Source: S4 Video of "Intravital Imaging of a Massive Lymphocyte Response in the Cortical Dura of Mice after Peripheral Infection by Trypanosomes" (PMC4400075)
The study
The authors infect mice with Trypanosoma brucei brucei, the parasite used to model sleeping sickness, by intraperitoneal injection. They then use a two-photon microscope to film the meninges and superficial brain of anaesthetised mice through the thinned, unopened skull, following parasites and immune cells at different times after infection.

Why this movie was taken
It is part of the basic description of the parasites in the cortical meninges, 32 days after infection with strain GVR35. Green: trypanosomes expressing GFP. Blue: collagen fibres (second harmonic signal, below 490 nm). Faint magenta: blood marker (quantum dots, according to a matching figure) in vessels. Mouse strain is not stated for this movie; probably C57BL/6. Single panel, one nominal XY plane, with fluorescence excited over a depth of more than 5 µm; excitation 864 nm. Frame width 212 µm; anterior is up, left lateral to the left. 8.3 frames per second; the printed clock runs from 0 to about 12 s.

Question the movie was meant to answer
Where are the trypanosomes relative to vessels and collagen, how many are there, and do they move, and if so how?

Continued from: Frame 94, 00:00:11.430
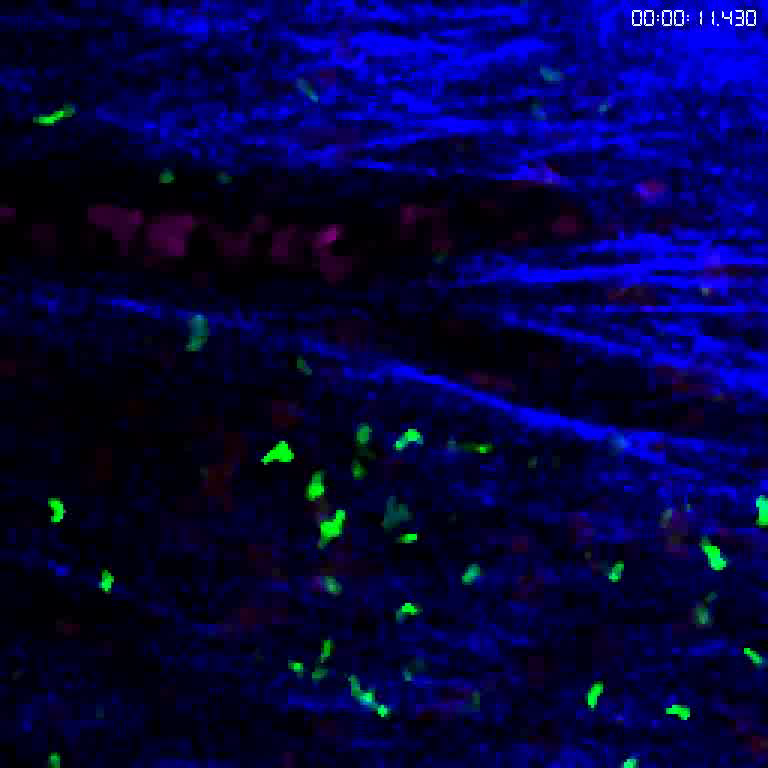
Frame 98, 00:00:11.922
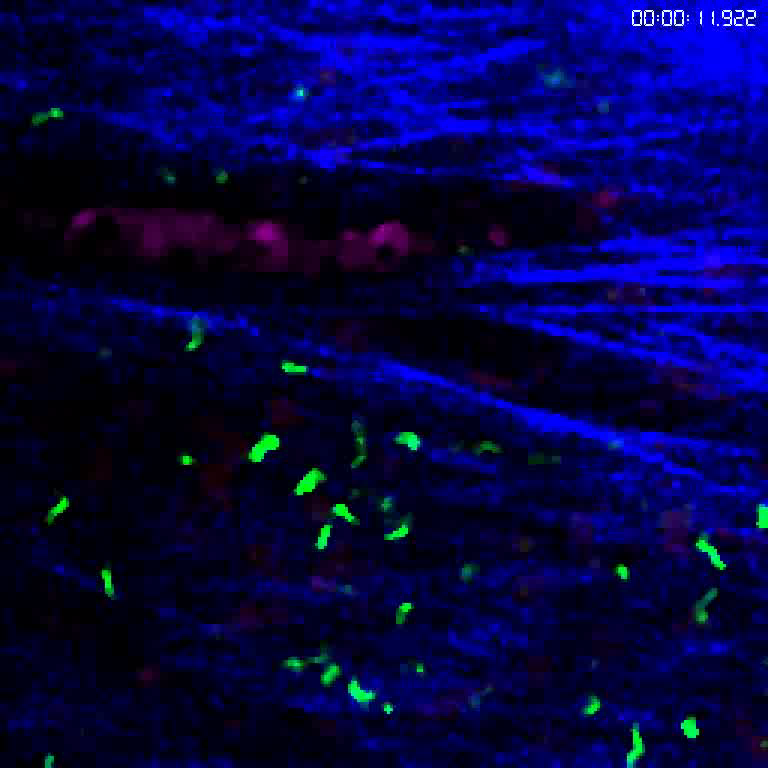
Trypanosomes are still beating hard without leaving their territories, and two groups now read more simply as single bodies weaving through the section. In the sparse collagen, two short profiles join into one wavy body about 13 µm long, then dim in place. The posterior-most line and limb briefly form a continuous thread of some 24 µm, favouring one parasite, before breaking up again.

The once star-shaped mass elongates, hooks over, then splits into two pieces, so a bend leaving the section or two cells both fit. Two neighbours straighten into oblique rods while shifting only a few micrometres. A thin parasite reappears near the collagen tip within about 8 µm of where one had faded, probably the same cell tilting back.

The marker outlines rounded gaps roughly 5–7 µm across, about blood-cell size, supporting cells in flowing plasma. The two anterior-margin parasites stay put, and no second parasite appears in the bloodstream.

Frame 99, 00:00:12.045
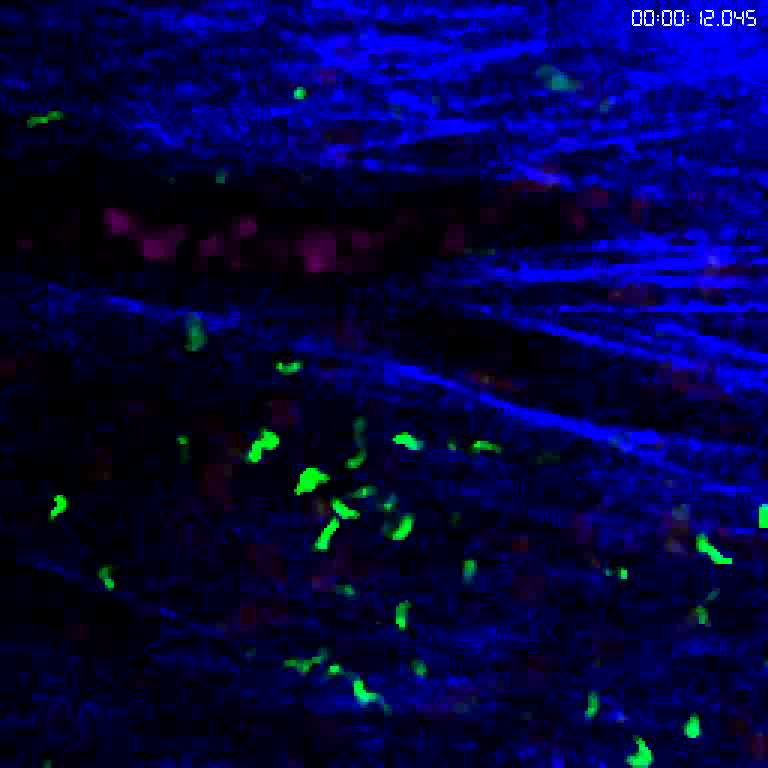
Even in a single 0.12 s step, the trypanosomes change shape much more than position. That is time for roughly one or two flagellar beats at the rates reported in culture. The parasite at the oblique bundle bows from a straight rod into a shallow U, its centre shifting only 1–2 µm. In the sparse collagen, one rod lengthens to about 10 µm toward its neighbour, and near the posterior edge a slender parasite bunches up, probably by bending or tilting. The posterior-most pieces thin into a broken, wavy line about 30 µm long, so one long parasite remains possible, but so do two.

Over the same step the plasma pattern is replaced and its rounded gaps vanish, as expected of fast flow. One anterior-margin parasite nearly fades while the other dims in place, probably through tilting, although one frame cannot exclude detachment.

Over 12 s, then, most visible parasites beat outside the blood and a few travel; what holds the rest remains unresolved.

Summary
*T. b. brucei* lives outside cells, and this movie shows a dense population doing so in the connective tissue of the meninges. Flagellar beating, known to be dynein-driven and too fast to resolve here, probably powers the constant bending. From 0 to 12.0 s most parasites fold, pivot and tilt through the optical section within small territories: followed profiles typically shift only about 2 µm net in a second, and few exceed 8 µm. Visible numbers therefore fluctuate without requiring arrivals or departures. Collagen stays still, so the movement is the parasites' own.

Some make headway: two cover about 13–15 µm between 0.6 and 1.6 s, one of them along the axis to which it had just turned, and another about 10 µm in a burst between 6.8 and 7.7 s. One parasite at the posterior end of the group straightens to about 22 µm by 6.76 s, then folds again without a run. Several compact or branched shapes could be one folded cell or two overlapping cells.

The plasma marker pattern is replaced in every frame, indicating fast flow around unlabelled blood cells. A single elongated GFP profile lies in the lumen at 9.095 s, in one frame only, while small profiles beside the vessel stay put.

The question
The movie answers partly. Location in the plane is clear: most trypanosomes lie outside the labelled vessel, chiefly in sparser collagen posterior to the oblique bundles, with fewer anteriorly (0, 6.760 and 12.045 s). The fibres share a strong common axis, but the parasites' bodies do not. Roughly 25–35 profiles are visible at once, but this is not a cell count, because bodies are cut by the section and may overlap. Motility is clear: most writhe in place (3.195–6.760 s), and a few travel (0.614–1.597 s). One is in the blood at 9.095 s. A dimmer, less certain signal appears there at 8.357 s. Abundant collagen bundles favour the dura, where related work also places the parasites (PMC5595162), but this single plane does not show depth or prove the layer. The cause of confinement is unresolved.

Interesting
1. Several parasites beat around nearly fixed centres, including one at the animal's right for almost 10 s. They may be entangled, tethered, crowded or reversing often. In mouse skin, trypanosomes caught in fibres and collagen bundles also move to and fro over short distances (PMC4956260), but about a quarter of free cells in culture tumble without any obstacle (PMC3116898). Confinement is clear, its cause is not. Faster volumetric imaging with a flagellar label could test for a fixed contact point.

2. Small profiles persist beside the vessel despite flow, about 6 to 13 µm beyond the edge of the labelled plasma. They are probably perivascular parasites rather than cells clinging inside the lumen, and could mark a site of exchange with blood. My confidence is moderate for position and low for exchange. Their brightness fluctuates far more than that of fixed marker spots, which favours tilting parasites over static autofluorescent cells. Endothelial labelling, z-stacks and uninfected controls would help.

3. Anterior to the vessel near the animal's left, what is probably one parasite moves about 30 µm net, toward the vessel's level and the animal's left, over 12 s. Its path runs where collagen is sparse, skirting the dense anterior bundles. Slow progress may thus hide in short intervals, and parasites may follow the looser tissue. My confidence is moderate, because identity is inferred between frames. Longer 3D tracking, compared across measured collagen densities, could test whether this is persistent or random motion.

